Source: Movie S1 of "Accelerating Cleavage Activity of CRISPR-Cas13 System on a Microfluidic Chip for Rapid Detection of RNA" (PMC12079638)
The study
The authors run a cell-free Cas13 assay, without target amplification, in a single straight microchannel (20 µm high) with a cation-selective hydrogel membrane at its centre. A voltage across the channel generates ion concentration polarization, intended to concentrate charged molecules. They test how this affects detection of RNA.

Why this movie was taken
It is the miRNA-21 test at 10 pM synthetic target, the lowest concentration in the series. The mix contains LbuCas13a, matching crRNA and a poly U reporter; 60 V is applied after preheating to 37 °C. Green is FAM fluorescence from reporter cut by Cas13; no cells are present. Epifluorescence, apparently one panel with no control alongside. The view is the anodic channel region beside the membrane; from the paper's layout the membrane should lie towards the right and the anodic reservoir towards the left, but neither is labelled. No clock or scale bar is visible in the frames checked; frame interval not stated.

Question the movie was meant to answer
Does reporter fluorescence change in the channel under voltage at this target concentration, and if so when, where and how?

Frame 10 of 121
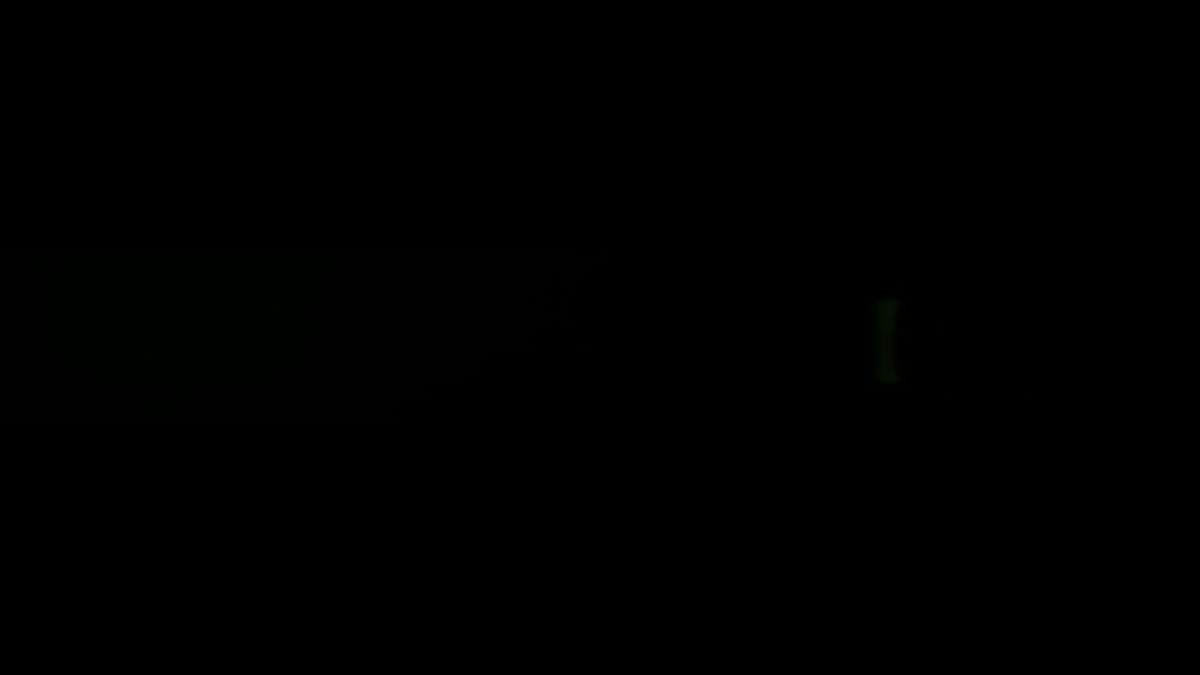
The system is a cell-free RNA sensor. LbuCas13a carries a crRNA complementary to miRNA-21. When the target pairs with that guide, Cas13's HEPN nuclease switches on and also cuts bystander RNA, including the poly U reporter, freeing FAM from its quencher. Each activated enzyme can cut many reporters, but at 10 pM few are activated, so bulk signal should build slowly; a bulk plate assay with the related LwaCas13a had a detection limit near 11 pM [PMC8055673].

The voltage addresses this scarcity. Cations cross the membrane while anions are largely excluded, so the anodic side becomes depleted of ions and its local field rises. Anions carried in by electroosmotic flow stack where electromigration balances it [PMC4721744]; here that should gather RNA and reporter.

Stacking is probably already under way. A weak, narrow FAM band spans the channel on its presumed membrane side and has moved just over one channel width toward the anodic reservoir since frame 3, brightening as it goes. A fixed glow from the membrane or its edge would not travel. The faint haze toward the reservoir extends past the channel walls, so it is background rather than cleaved reporter. Even a true plug could be stacked, incompletely quenched reporter, so this does not demonstrate Cas13 cleavage.

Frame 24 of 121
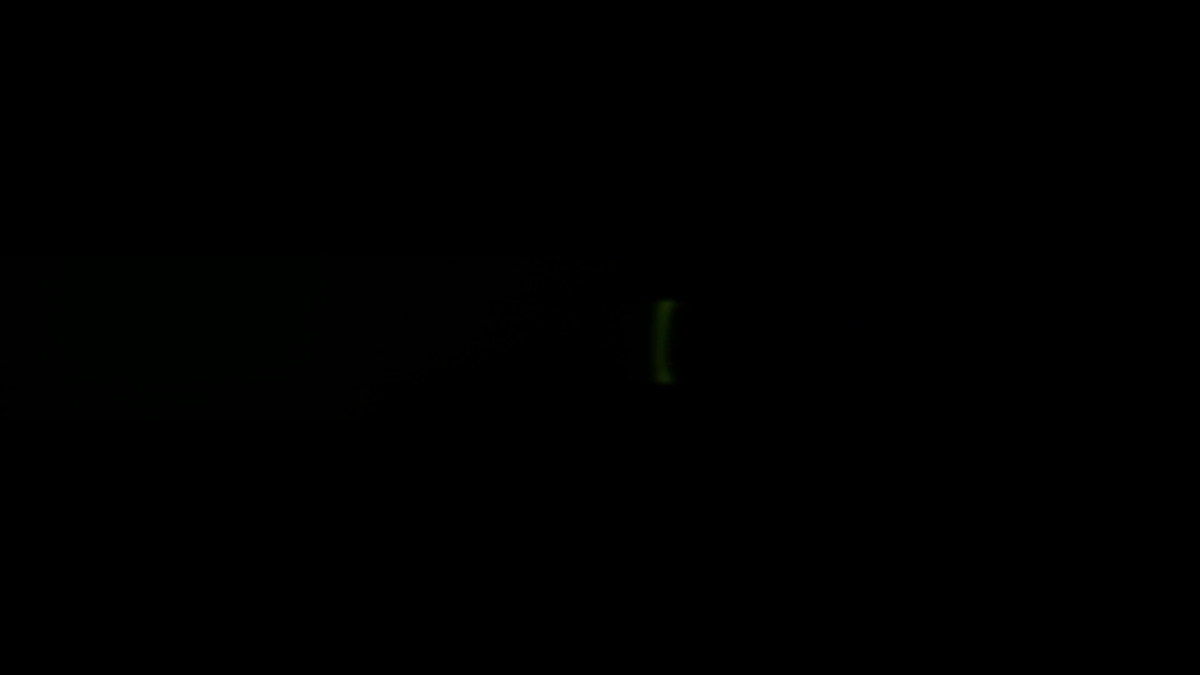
The ion-depleted zone is probably expanding toward the anodic reservoir, pushing the stacked FAM-labelled molecules ahead of it. The plug travels nearly three channel widths away from the presumed membrane, at nearly constant speed after a slower start, leaving no detectable FAM behind. The balance point for anions is therefore still moving.

The plug narrows slightly while its FAM signal roughly doubles, so focusing is outpacing diffusion. It bows, with its ends trailing toward the membrane along the side walls, as expected if electroosmosis is strongest there and the centre flows back.

Brightening could come from the plug sweeping up more reporter and already freed FAM, from Cas13 cutting reporter within it, from more even illumination further along the channel, or from a mixture. The solution ahead shows no FAM above background, so there is no sign of bulk cleavage, but without a no-target control local cleavage remains unproven.

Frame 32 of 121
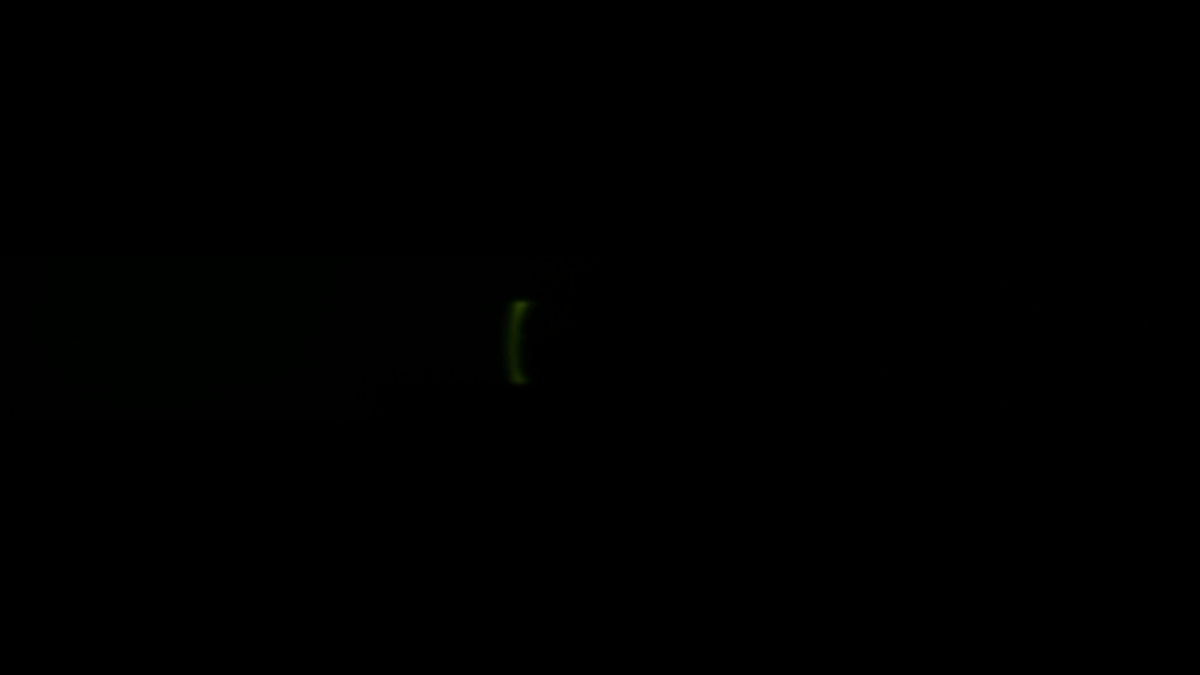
The depletion zone is still growing toward the anodic reservoir: the FAM plug moves almost another two channel widths at almost the same step per frame, with no slowing. The anions have therefore not reached a fixed balance point, and the channel behind them stays dark, so little fluorescent material is leaking back toward the membrane.

The plug gains about a quarter in FAM, but unevenly. It is almost flat through most of the interval, then gains about a tenth in the last step alone, and one wall-side end brightens by about half while the other end and the centre change much less. Recirculation along that wall probably carries molecules into its end, although cleavage there is not excluded.

The slow part of this gain is about what sweeping up more reporter and already freed FAM would give, and steady cleavage by Cas13 would look the same because distance and time rise together at constant speed. The last step is too large for steady sweeping, but one step could be chance. Continued brightening after the plug stalls would weaken the sweeping explanation, though flow could still deliver FAM.

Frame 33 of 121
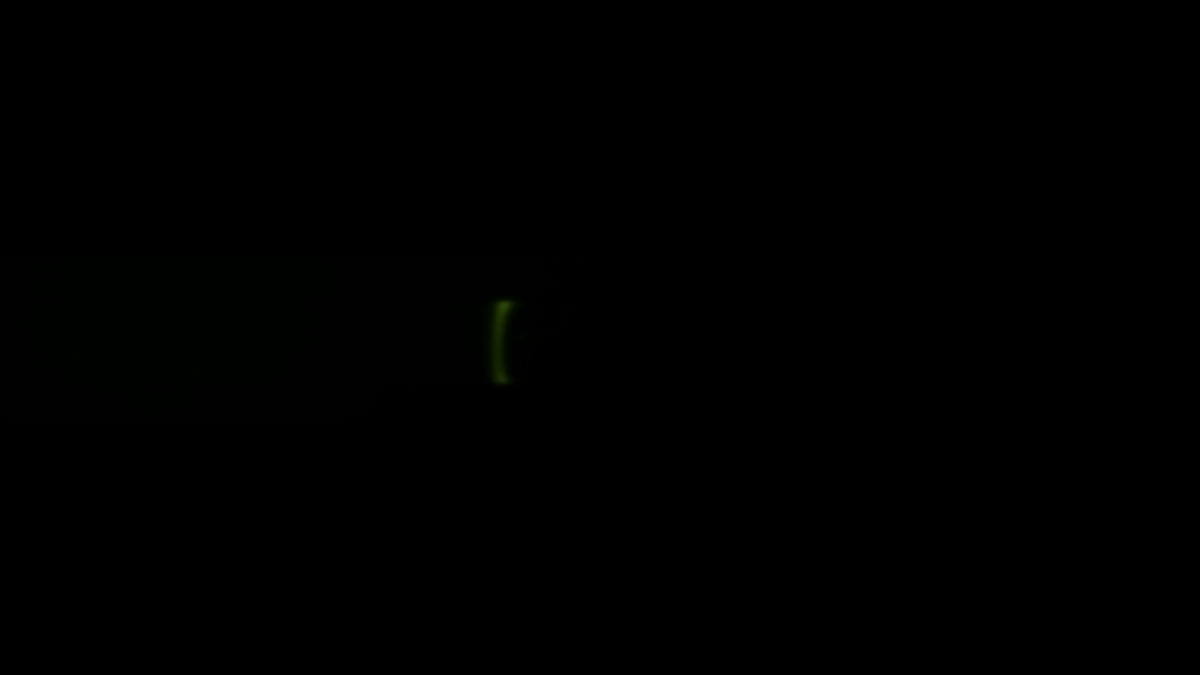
The reaction zone has begun to gain FAM abruptly. In this single step the plug brightens by about a fifth, at its centre and both wall-side ends alike, after many steps of only a few percent; it is the second large gain in a row. The depletion front meanwhile keeps its earlier pace, advancing about a fifth of a channel width, so faster sweeping is not the cause.

The background around the channel does not change, which argues against a change of exposure. A rise in Cas13 cleavage, a richer pocket of reporter or freed FAM arriving at the plug, or stronger electroosmotic delivery could each do this.

That step is about as long as the plug is wide, yet no detectable FAM remains where it was, so the fluorescent molecules move with the front. Fragments cut by Cas13 would probably do the same, because FAM and any attached RNA phosphates are negatively charged, so position cannot distinguish fresh cleavage from stacking. The plug keeps its bow and bright wall ends, so the flow pattern probably persists.

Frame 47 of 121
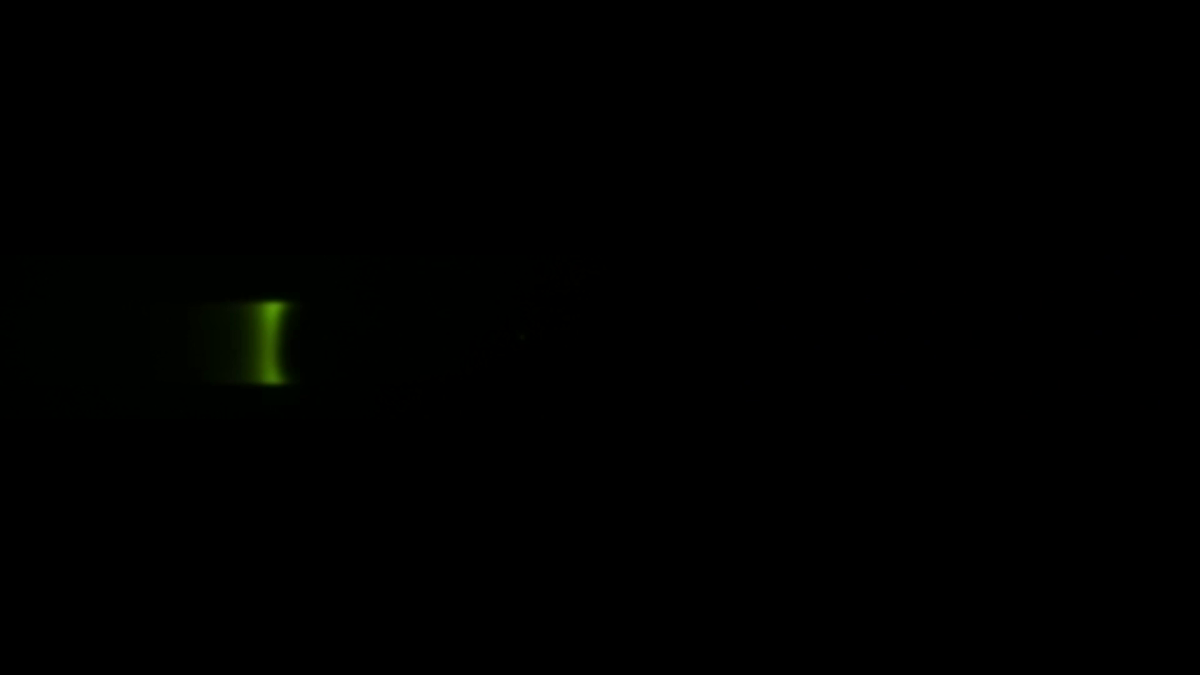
The reaction zone is now gaining FAM far faster than it advances. The plug moves nearly three channel widths toward the anodic reservoir, only slightly slower than before, while its peak rises more than two and a half times and its total FAM more than fourfold as it widens. Growth is steepest at the start, about a quarter per frame, and fades to a few percent per frame by the end. Distance travelled since the first note grows by only a little over half, so sweeping up an evenly spread reporter no longer explains the gain easily, weakening my earlier reading. Cas13 cutting reporter within the plug is now more plausible, and the levelling would fit reporter running down, but faster electroosmotic delivery, a patch of richer solution, uneven illumination or a nonlinear camera response could contribute.

A fading shoulder also develops on the reservoir side, while the membrane-side edge stays sharp and the channel behind stays dark. The steep field in the depletion zone probably keeps anions from crossing that edge, whereas the weaker field ahead lets them spread. The shoulder could be overflow from stacking, or cleaved fragments with a different mobility; without a no-target control, these cannot be separated.

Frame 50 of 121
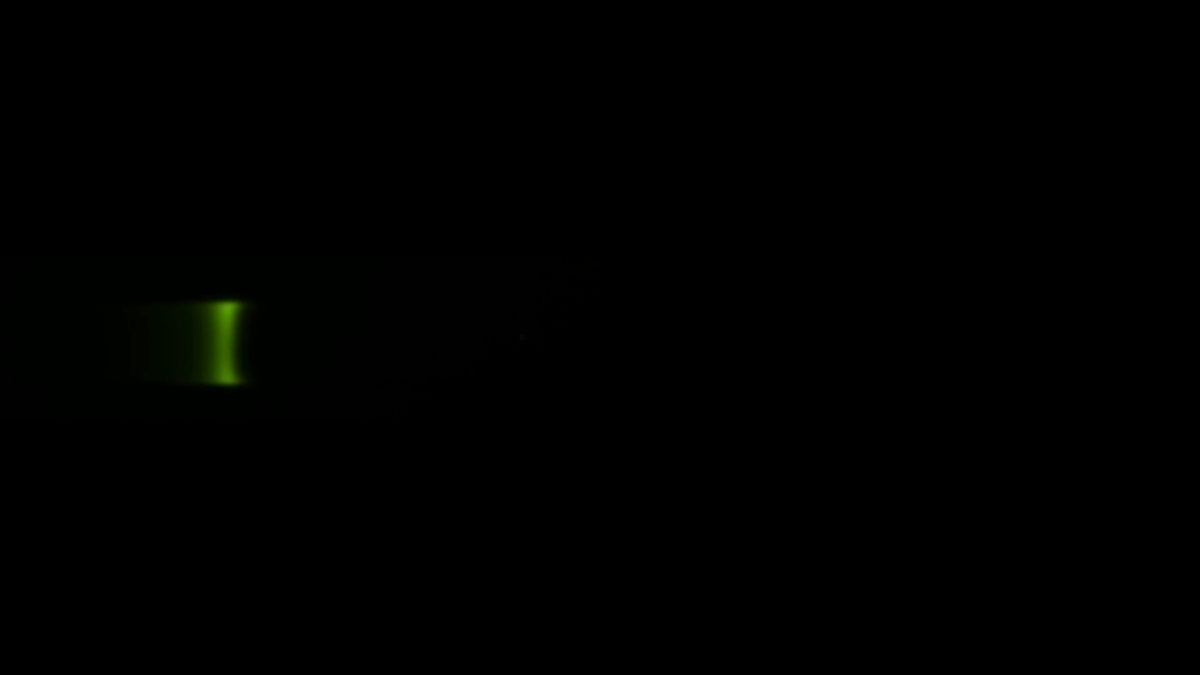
The front of the depletion zone is still moving toward the anodic reservoir, but it is losing speed. The FAM plug advances a little over half a channel width in three steps: the first matches the earlier pace, and the next two are about a fifth shorter. At fixed voltage, a longer ion-poor zone has a higher resistance and passes less current, so the membrane probably removes ions more slowly. An approach to a balance point for the anions would look similar.

The faint shoulder travels with the plug and extends slightly further ahead. Its FAM is therefore probably tied to the moving front, leaking or spreading from the plug, rather than coming from uniform cleavage in the incoming solution.

FAM in the plug rises by about 7 or 8%, with the wall-side ends still brightest. That is only two or three percent per frame, a small fraction of the rate during the steep rise. Cas13 cleavage may be slowing as reporter runs down, or the extra delivery may have passed; the two look the same here.

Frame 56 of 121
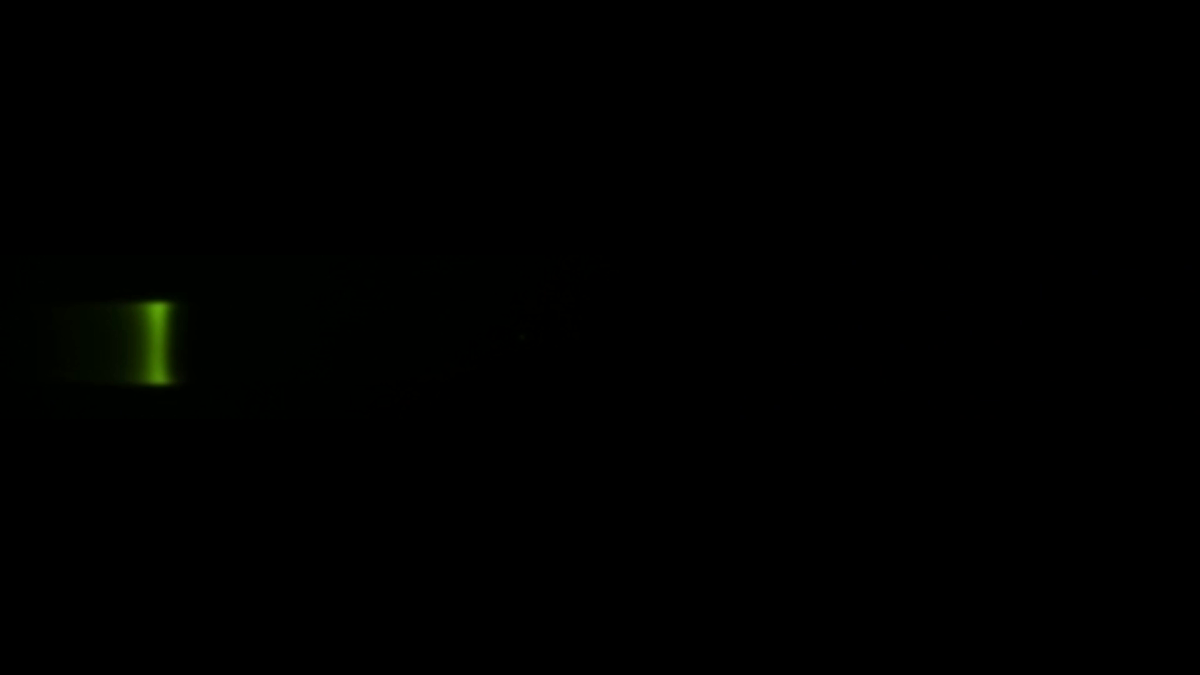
The depletion zone keeps pushing the stacked anions toward the anodic reservoir, but the slowing is step-like. The FAM plug advances a little under one channel width: its first step nearly matches the earlier pace, then five almost equal steps are each about a third shorter. That weakens my earlier suggestion of a smooth slowdown from rising resistance or a nearby balance point, either of which should keep shortening the steps. A sudden change in current or flow is possible, but with no clock, so is a change in frame interval.

The bow flattens and FAM in the channel centre gains on the wall-side ends, so recirculation at the front has probably weakened or mixing across the channel has improved. The shoulder reaches slightly further ahead, and the channel behind stays dark, so the front still retains its anions.

FAM in the plug rises by about a tenth over six steps. Cas13 cleavage may continue, but this interval shows no burst of it.

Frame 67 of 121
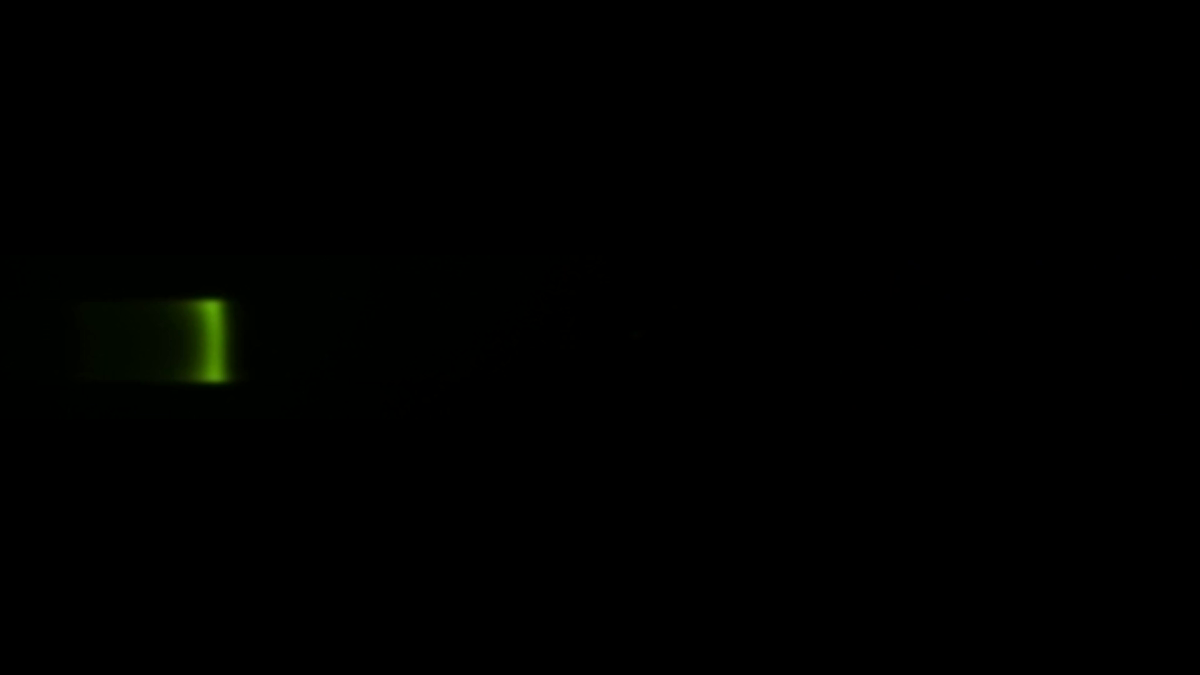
The depletion zone is still growing toward the anodic reservoir, but its front is now much slower. The FAM plug advances in shrinking steps until about halfway through the interval, then appears to run back toward the membrane. That reversal is the stage being moved: a faint speck in the dark channel, still until then, shifts the same way by at least as much, and the channel walls shift slightly too. Measured against the speck, the anions keep creeping reservoirward, by about 0.7 of a channel width overall, at under half their previous speed per frame.

This progressive slowing restores the explanation I had weakened, with rising resistance or an approaching balance point limiting the front.

The plug keeps gaining FAM although its front has slowed: its total rises by about a seventh, more than in the previous interval over a longer path, and by about a tenth when frames with the plug at the same place in the view are compared. Sweeping alone should have slackened, so this favours Cas13 cleavage or continued electroosmotic delivery. The membrane-side edge stays sharp, and the shoulder now reaches further ahead along the walls than in the centre, so the bow has reversed.

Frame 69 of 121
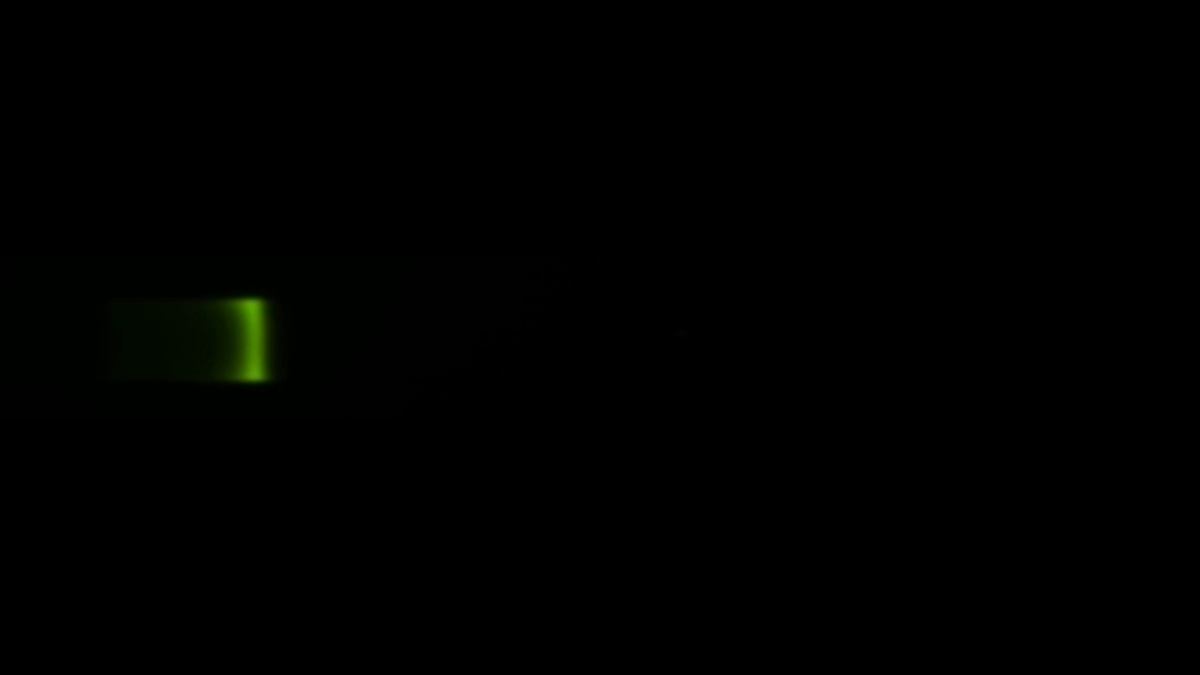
The depletion zone has almost stopped growing, and the stacked anions are probably close to a balance point. The FAM plug seems to run back toward the membrane, but the faint speck in the dark channel shifts the same way and slightly further, which supports my earlier reading of stage movement. Relative to the speck, the front gains under a hundredth of the view in two steps, apparently slower again, although so small a difference is near the measuring error.

The plug keeps its peak FAM, its sharp membrane-side edge and its brighter wall-side ends, and the shoulder still reaches further toward the reservoir along the walls than in the centre. Focusing and recirculation therefore probably persist without a long advance of the front. Near-stalling makes this a better period for separating Cas13 cleavage from sweeping, but two steps are too few: the steady signal shows no burst of cleavage, yet cannot exclude a slow one.

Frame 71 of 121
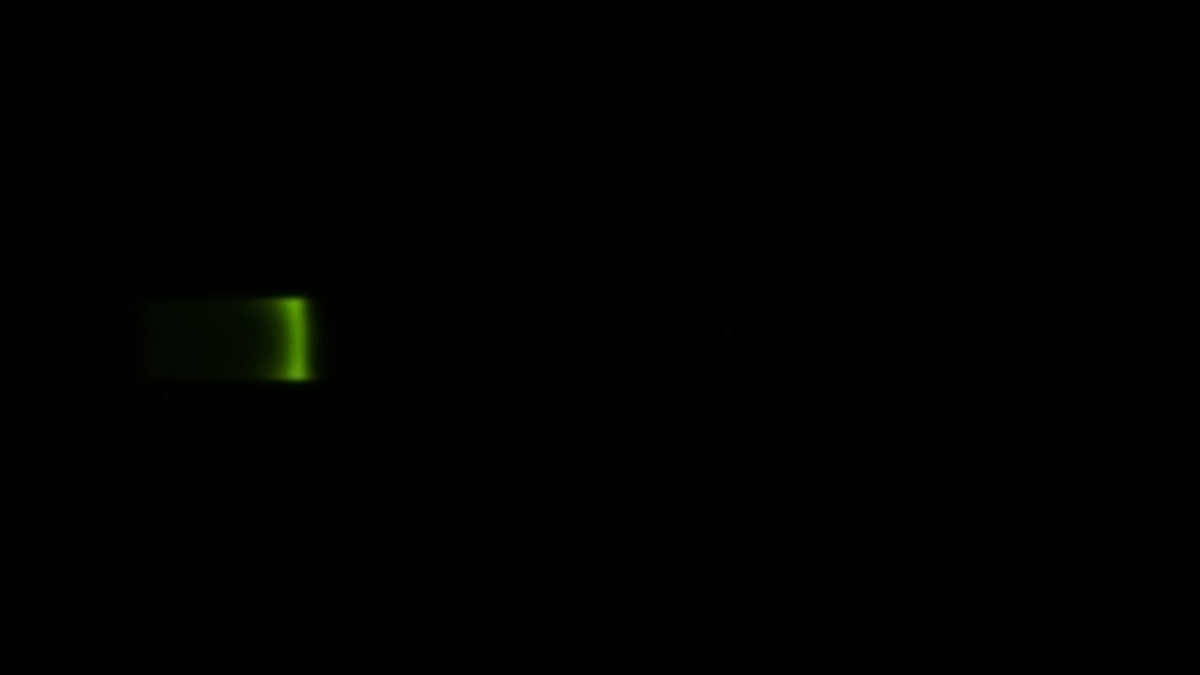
The stacked anions are hardly advancing. The FAM plug and the faint speck in the dark channel both run toward the membrane in two similar steps, so nearly all of this motion is still stage movement. The plug lags the speck by only about half a hundredth of the view, meaning that the depletion front may still creep toward the anodic reservoir, but this is close to the measuring error.

The dim haze ahead, which lies within the channel walls and ends abruptly well short of the newly exposed channel on the reservoir side, is spreading faster. Its edge lags the speck by more than twice as much as the plug does, so it is not a fixed mark on the channel. It is probably a second, weaker front of FAM-bearing anions moving out from the plug; in another concentration-polarization device, anions with different mobilities separated in this way [PMC4721744]. Beyond it no FAM shows above background, so there is no glow from bulk cleavage.

The plug keeps its sharp membrane-side edge and bright wall-side ends. Its signal is steady to within a few percent, which shows no burst of Cas13 cleavage but cannot exclude slow cutting.

